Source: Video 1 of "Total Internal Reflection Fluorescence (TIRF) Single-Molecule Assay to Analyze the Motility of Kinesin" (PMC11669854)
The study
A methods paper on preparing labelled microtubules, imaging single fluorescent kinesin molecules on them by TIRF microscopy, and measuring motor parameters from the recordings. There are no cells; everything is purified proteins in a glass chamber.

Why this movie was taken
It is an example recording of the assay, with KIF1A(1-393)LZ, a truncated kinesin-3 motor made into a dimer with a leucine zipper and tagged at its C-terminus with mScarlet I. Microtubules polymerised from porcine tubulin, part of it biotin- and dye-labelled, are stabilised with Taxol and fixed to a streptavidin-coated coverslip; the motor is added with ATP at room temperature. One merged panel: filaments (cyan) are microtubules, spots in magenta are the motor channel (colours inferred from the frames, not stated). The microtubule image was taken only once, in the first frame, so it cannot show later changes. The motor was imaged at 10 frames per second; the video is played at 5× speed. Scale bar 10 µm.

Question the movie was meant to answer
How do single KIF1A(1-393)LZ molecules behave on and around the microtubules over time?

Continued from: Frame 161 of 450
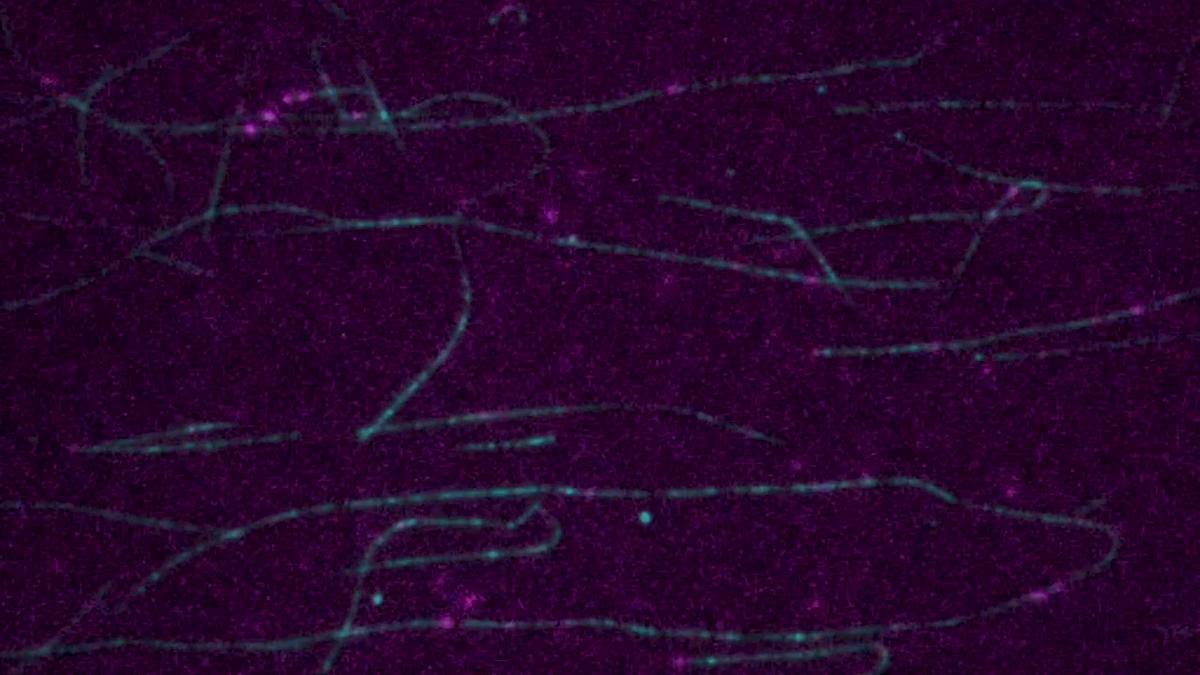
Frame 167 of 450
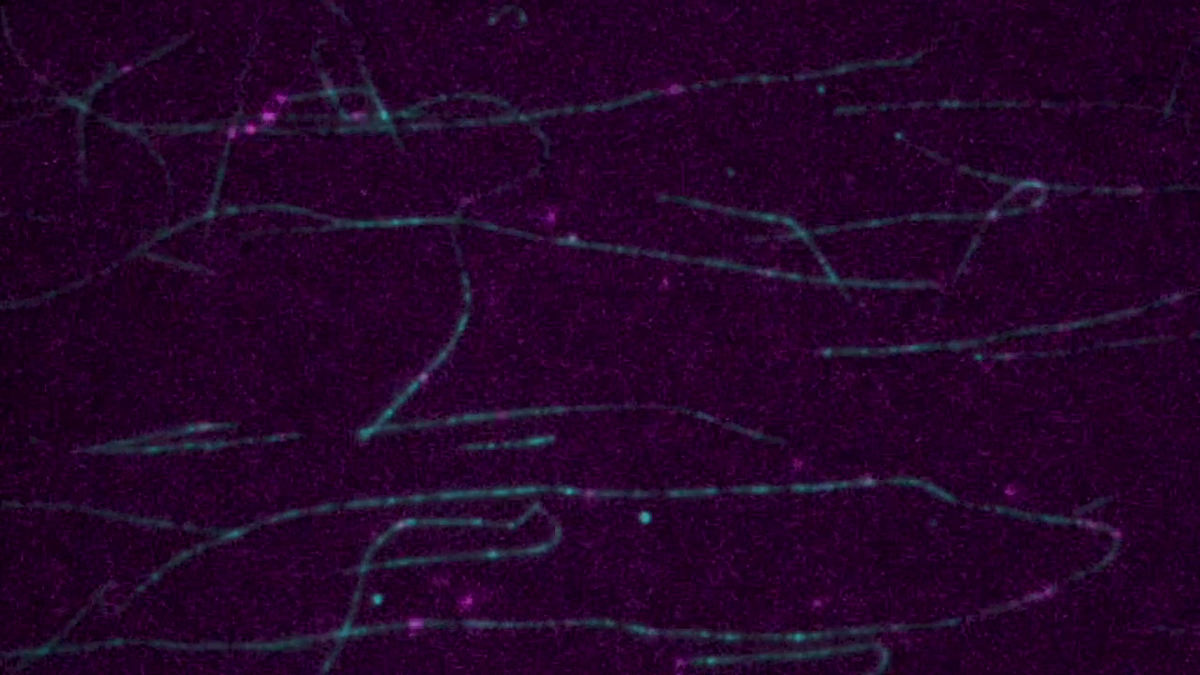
KIF1A dimers on the same preparation are stepping, arriving and stalling side by side. The motor on the lowest long filament keeps walking away from the large bend, and signal on the looped filament moves from the crossing around the loop, again matching its inferred polarity. Dim motors on the curved filament and on the filament below the kinked one each advance about 2 µm toward their plus ends, at the same pace as brighter ones.

On the short bundle, the walker reaches the free end of its own filament by about frame 164 and stays there, marking that end as plus. It now sits close to the bright upper pair, which belongs to the neighbouring filaments. By frame 167 another spot lies where the crossing filament meets them. Weak signal higher on that filament at 160–161 lies on a line with it, so it is probably a motor walking down the crossing filament.

Beside the kinked filament, diffuse motor signal strengthens at 162–163 and is gone by 166, with no travel along a track. This is probably a short-lived contact with glass or with the nearby loose filament end. The stalled motor on the long top filament and the hairpin-end signal persist.

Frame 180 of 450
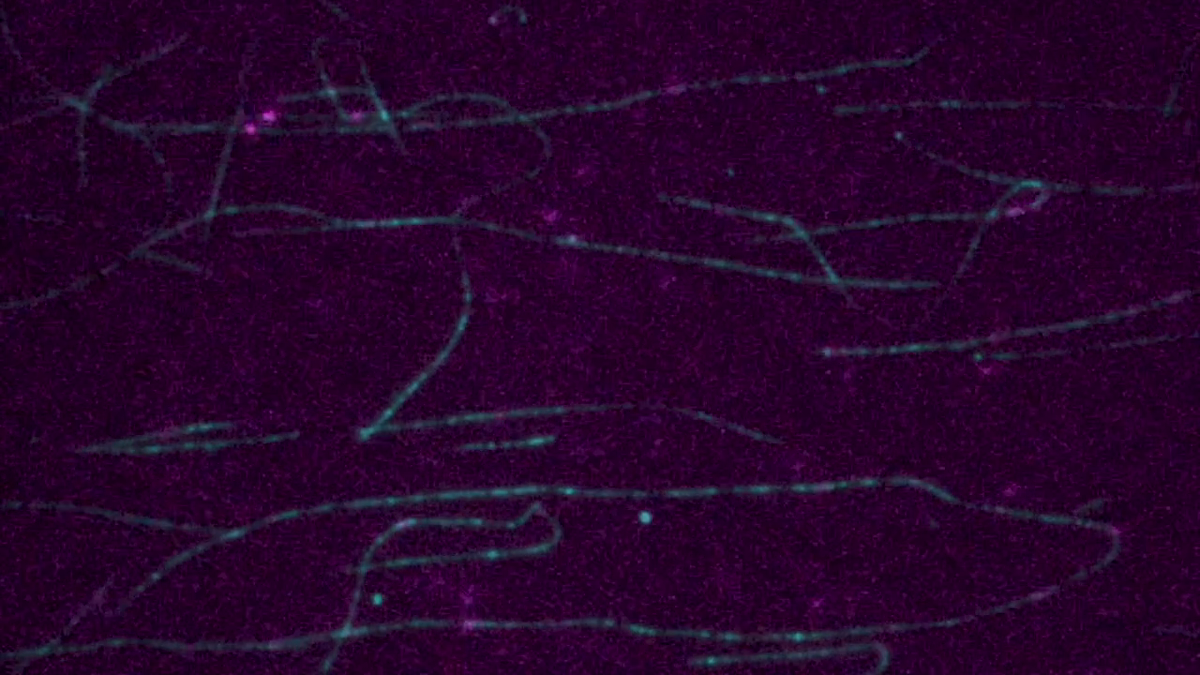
A KIF1A motor is held at the end of its track. On the short bundle, the motor that had walked to the filament's free end stays there, is bright until about frame 173, then fades and is largely gone by 180. The bright upper pair beside it is unchanged. Because the walker stopped exactly where its own filament ends, and the pair lies on neighbouring filaments, running out of binding sites explains the stop without any roadblock. It then let go or bleached.

The spot near the crossing filament leaves its place by 169, and signal lower on that filament at 175–180 lies on the line expected for the same motor walking at the usual pace, although it is hardly seen in between.

A dim motor appears on the kinked filament by 171 and hardly moves through 180, a paused or inactive motor. On the filament below, the dim walker continues to about 178 before it is lost, and the curved-filament walker disappears at about 171, some 5 µm short of the junction, so not every run ends at a plus end. Faint signal returns to the blunt end as another long run arrives. On the looped and lowest long filaments motors keep walking, so the pace of transport has not changed. The stalled motor on the long top filament remains.

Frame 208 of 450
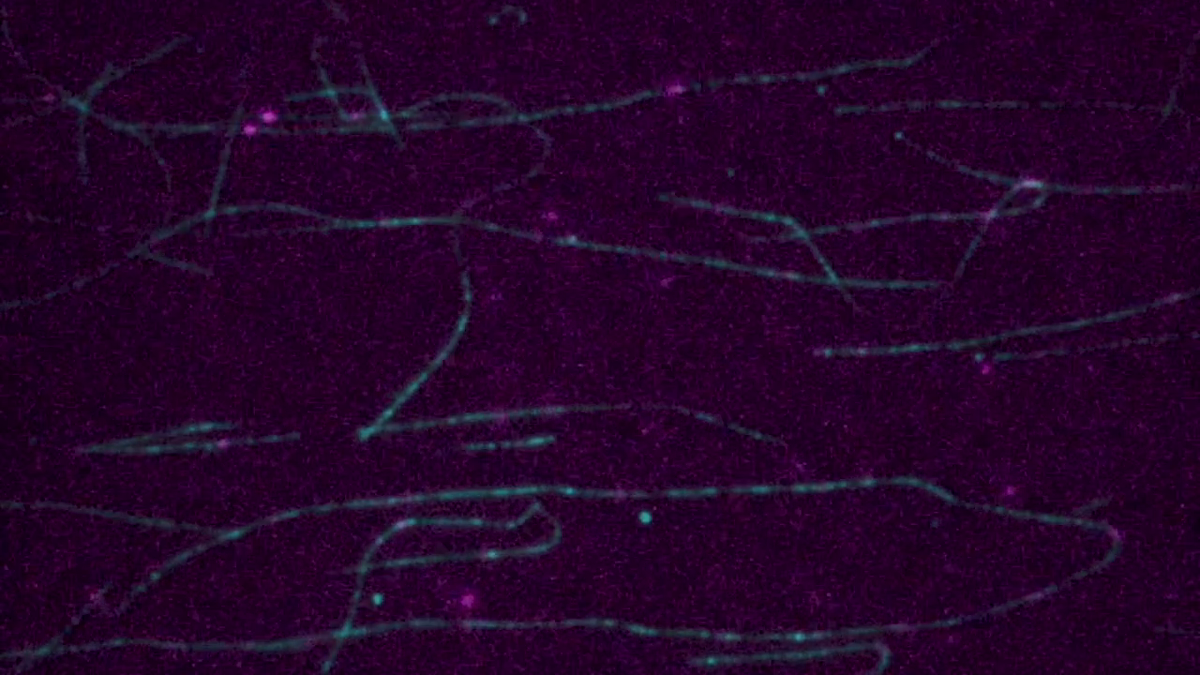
KIF1A dimers are again entering the looped microtubule and reoccupying plus ends. Signal at the loop's crossing at frame 199 shifts up the loop by 203 and reaches its top by 208, moving at a constant rate and following the polarity inferred earlier. The tight bend does not stop this motor. An earlier dimmer motor, in the loop at 180, has by 208 left it and walked well along the straight part toward the plus end. On the long filament below the kinked one, a new motor starts a run near its far end at about frame 200.

The middle filament's tip is occupied from 189 to 203 and fades by 208. A separate spot just beyond it stays in one place at constant brightness, so it is probably on glass and must not be counted as an end-held motor. The blunt end is occupied from 185 onward.

The stalled site on the long top filament keeps nearly the same brightness, with only frame-to-frame flicker, so the motor or motors there have neither left nor been joined. The bright upper pair remains fixed on its two filaments.

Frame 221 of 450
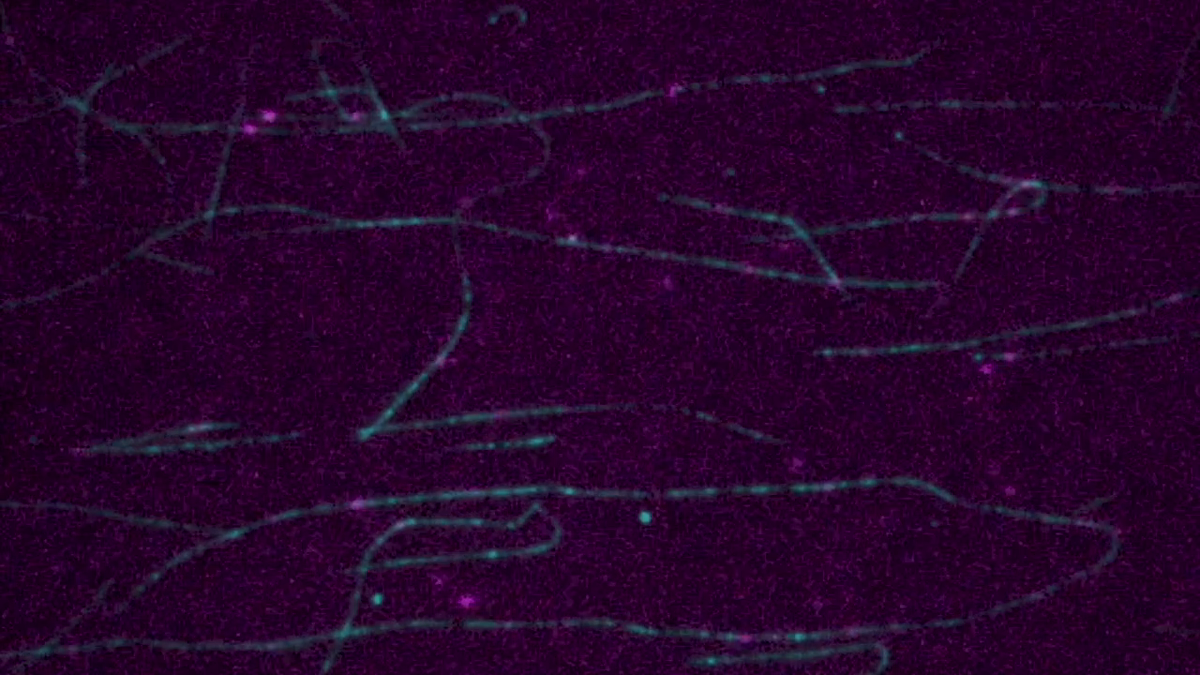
A KIF1A dimer carries a run right around the looped microtubule. The signal at the top of the loop at frame 208 follows the outer curve by 212–215, then heads back along the lower side, nearing the crossing by 221, about 4.5 µm at a steady rate. Strong smooth bending of the lattice neither ejects the motor nor slows it noticeably. A second signal sits at the crossing from 219, so a motor there could soon meet the walker or could belong to the other strand.

The long-run motor on the filament below the kinked one covers about 5 µm. The plus end of that filament brightens at 217 and keeps only a weak signal to 221. On the upper arm of the large-bend filament, a bright new motor appears near its far end at about frame 213 and walks about 3 µm toward the bend. Near the kinked filament, signal lies on the track at 212–217 but beside it at 219, more like loose contact or separate molecules than one walk. New motors bind the curved filament and the thin filament next to the glass-associated spots. The bright upper pair and the stalled motor on the long top filament hold their places.

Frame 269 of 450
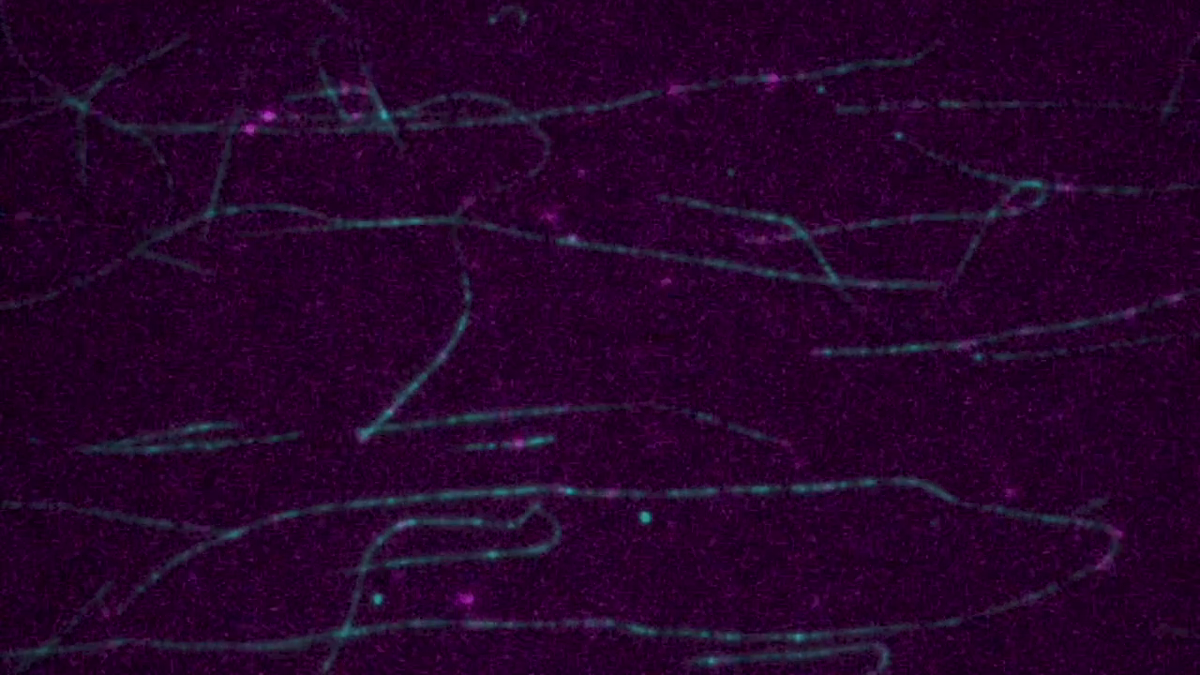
KIF1A dimers now make some of the clearest long runs. On the upper arm of the large-bend filament, a bright motor advances about 18 µm toward the bend from frame 221 to 269 at a constant rate, and a dimmer one ahead of it covers about 17 µm. On the long filament below the kinked one another walks about 19 µm, passing a stationary spot near frame 245 without stopping. This fits continuous ATP-driven stepping, with one head staying bound while the other moves. Travel toward the bend on the upper arm and away from it on the lower arm is as expected for one continuous microtubule.

At a similar rate, a motor on the thin filament that crosses the loop passes the intersection between frames 245 and 269 without visibly stalling or switching tracks. Others are less steady: one lands on the short isolated filament by about 249 and creeps only about 3 µm toward its brighter end, at less than half the usual pace, and one at the sharpest part of the large bend creeps about 3 µm from 235 onward.

On the curved filament, walkers reach the sharp junction by about 266. Signal reappears near the looped filament's inferred plus end. The bright upper pair and the stalled motor on the long top filament remain.

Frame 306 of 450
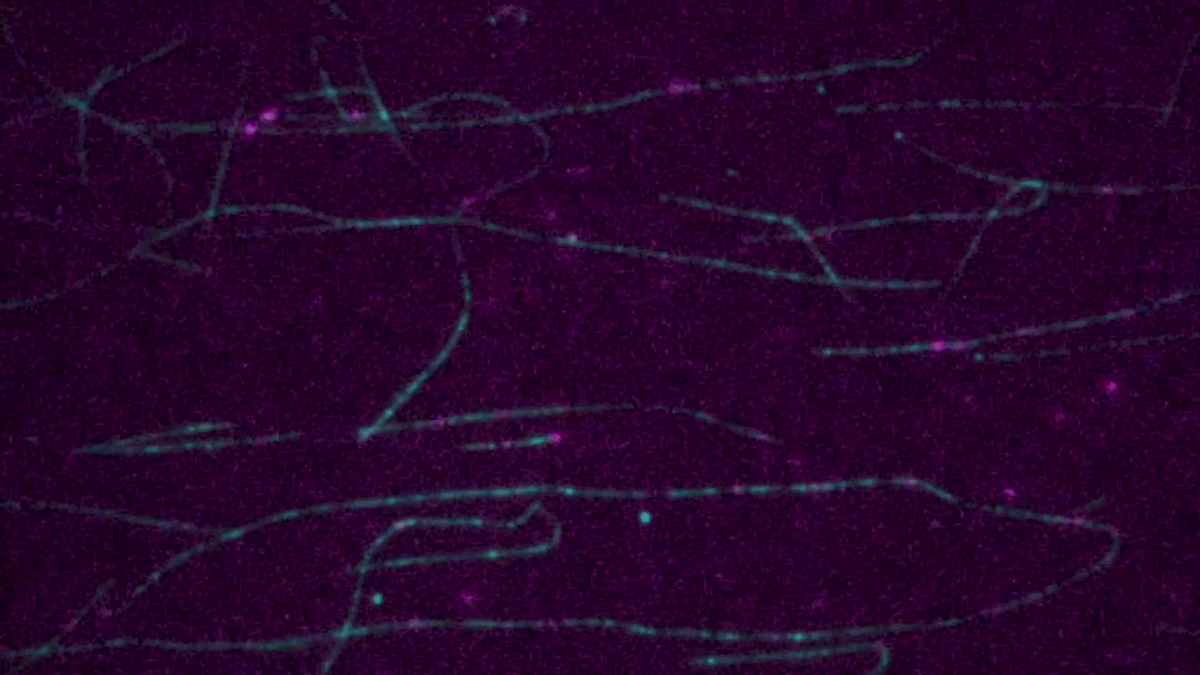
KIF1A dimers are still finishing runs at track ends. On the short isolated filament the slow motor creeps almost to the brighter end by about frame 283 and dims. From 287 a bright motor covers the last 2.5 µm at the normal pace and reaches the end by 293, which then brightens strongly. This confirms that end as plus and shows fast and slow motors on the same lattice. At the sharp junction, signal holds from about 266 to 285 and then disappears by detachment or bleaching; another walker arrives near 306.

On the thin filament crossing the loop, the earlier motor continues away from the intersection, and after 290 another takes the same path without an obvious stall. The bright long run on the large-bend filament ends at about 276, still some 35 µm short of the bend, by detachment or bleaching. Another motor behind it carries on toward the bend at the usual pace. The motor creeping through the sharpest part of the bend speeds up after about 283 and leaves along the lower arm, so its slowness was temporary.

On the blunt-ended filament a motor walks about 5 µm toward the blunt end between 296 and 306. One bright spot on the long top filament drifts backward by about 1 µm, dims after 281 and is gone by 304, more like loose diffusion than stepping. Its stalled neighbour and the upper pair remain.

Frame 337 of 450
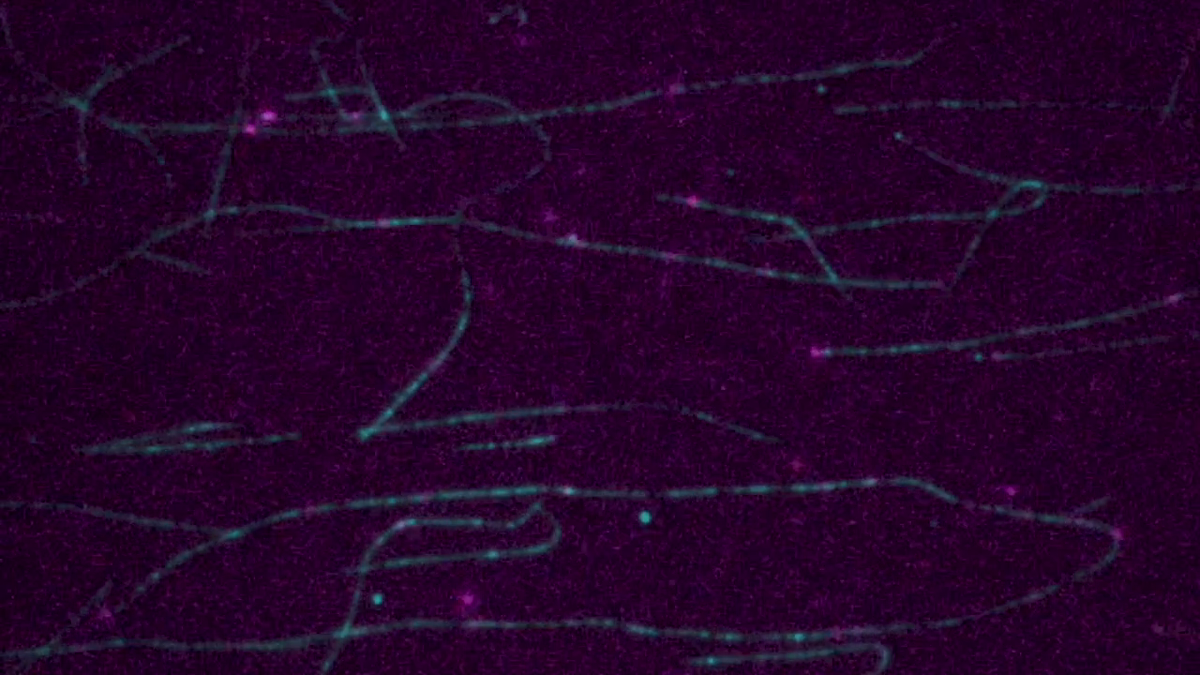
A KIF1A dimer completes its walk to the blunt end, confirming that end as plus. The bright motor seen at frame 306 moves steadily along the track, arrives by about 327 and does not step off at once. At 332 a second signal trails just behind the occupied tip, and by 337 only one bright tip spot remains, so a follower probably joined the held motor, although the first could have been replaced. Another motor is already far upstream on the same filament.

On the short isolated filament, the end signal weakens to about a fifth of its brightness by 320, then rises again near 325 as another walker arrives, and is gone by 337. The long occupancy is therefore a sequence of motors, not one hold. Signal recurs at the sharpest part of the large bend, around 311–321 and again at 337. Motors may slow on this curved lattice, or separate arrivals may coincide there.

On the curved filament a motor sits still at first, starts walking at about 323 and covers more than 5 µm toward the junction by 337. The looped filament carries another signal around its loop by 316, and a new motor sits on the kinked filament by 337. An off-track spot shifts after 316, then vanishes by 327, which fits loose attachment. The upper pair and stalled motor remain.

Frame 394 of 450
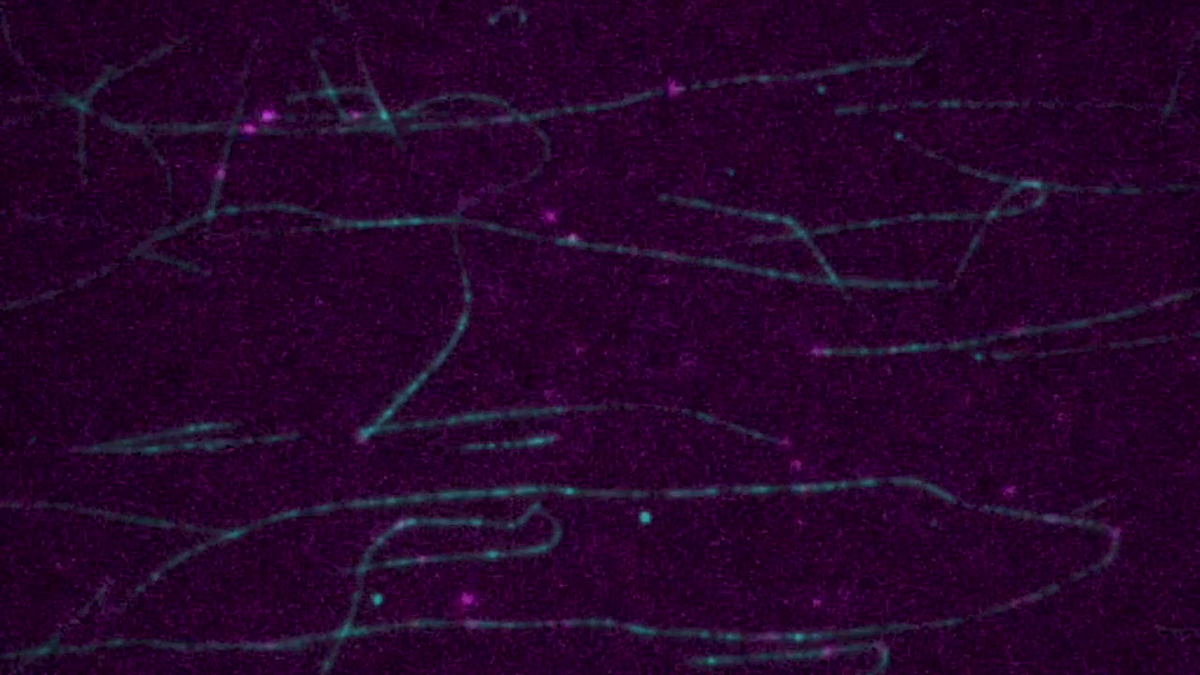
A KIF1A dimer on the kinked filament walks through the kink. It covers about 4 µm to frame 347, is at the bend at about 354, and continues down the steep arm for roughly 3 µm more at the same pace before it is lost by 364, just short of the crossing with the long filament. The sharp corner therefore did not eject it; it detached or bleached later. Its direction puts the plus end of this filament beyond the kink.

Another dimer walks from the upper-left along the long top filament, passes the lower spot of the bright upper pair at 345–351 without a pause, and is still moving at 394, about 20 µm on. That fixed spot did not block it, perhaps because it occupies another protofilament or an adjacent filament.

Plus ends keep refilling. On the curved filament a motor reaches the sharp junction at about 357 and is held there to about 394, one of the clearest long holds. The blunt end's signal drops around 358, then recovers by about 378 as another walker arrives. The middle filament's tip is occupied from about 373.

On the long filament below the kinked one, a brief elongated signal is seen at 347, and a fixed weak spot persists farther along, a paused motor rather than a visitor. A motor walks along the crossing filament from 380. The upper pair and stalled motor persist, and the off-track spot above the long filament dims and recovers.

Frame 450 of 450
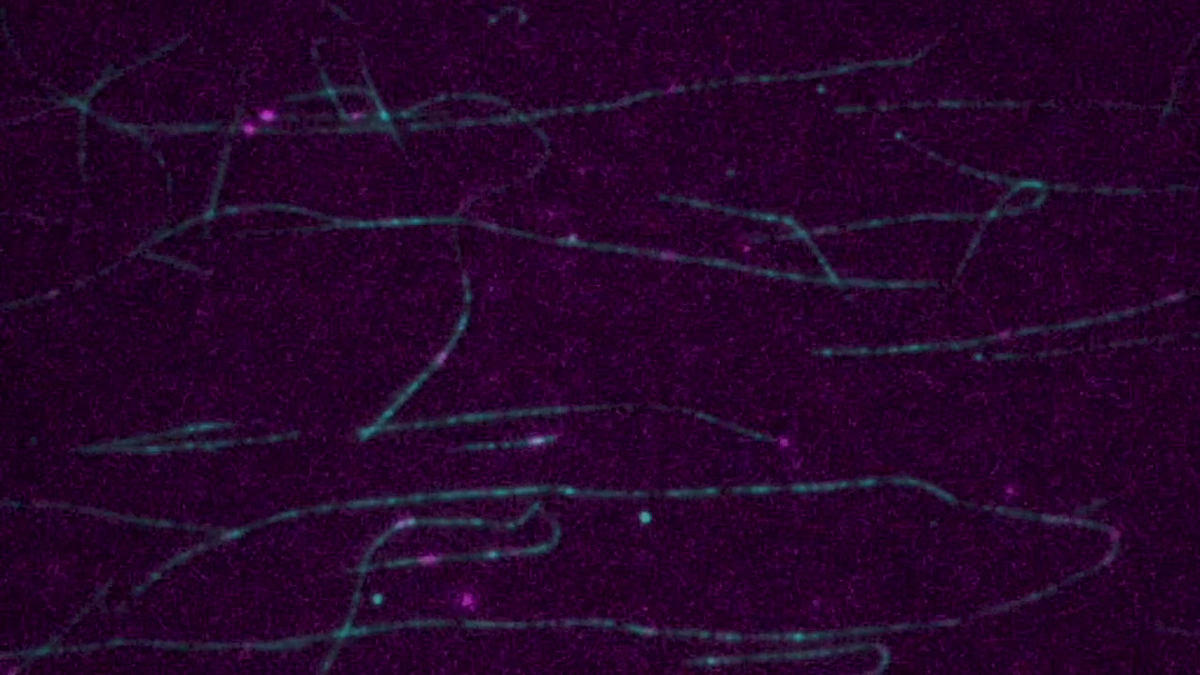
KIF1A dimers are still landing and walking at the end of the movie. On the curved filament, a motor that appears near frame 434 heads toward the sharp junction and covers about 3 µm between 441 and 449. On the short isolated filament, signal moves about as far toward the established plus end by 450. Both match the pace of the earlier long runs, so the slow creeper on that short track was probably limited by its own state, not by the lattice. On the looped filament a bright motor walks about 11 µm toward the plus end between 410 and 440.

Plus ends keep refilling. The middle filament's tip signal is lost by about 406, returns weakly near 430, and at 441 motors on its arm are followed by a bright tip at 450. The blunt end empties by about 427, and the hairpin end is occupied around 418–433, then vacated. The fixed weak spot on the long filament below the kinked one is still there, a lasting pause site or stalled motor.

The stalled motor on the long top filament keeps its brightness to the end, apart from frame-to-frame flicker, and the upper pair stays fixed and equally bright. Some bound motors therefore never walk, and their fluorescence has not bleached away.

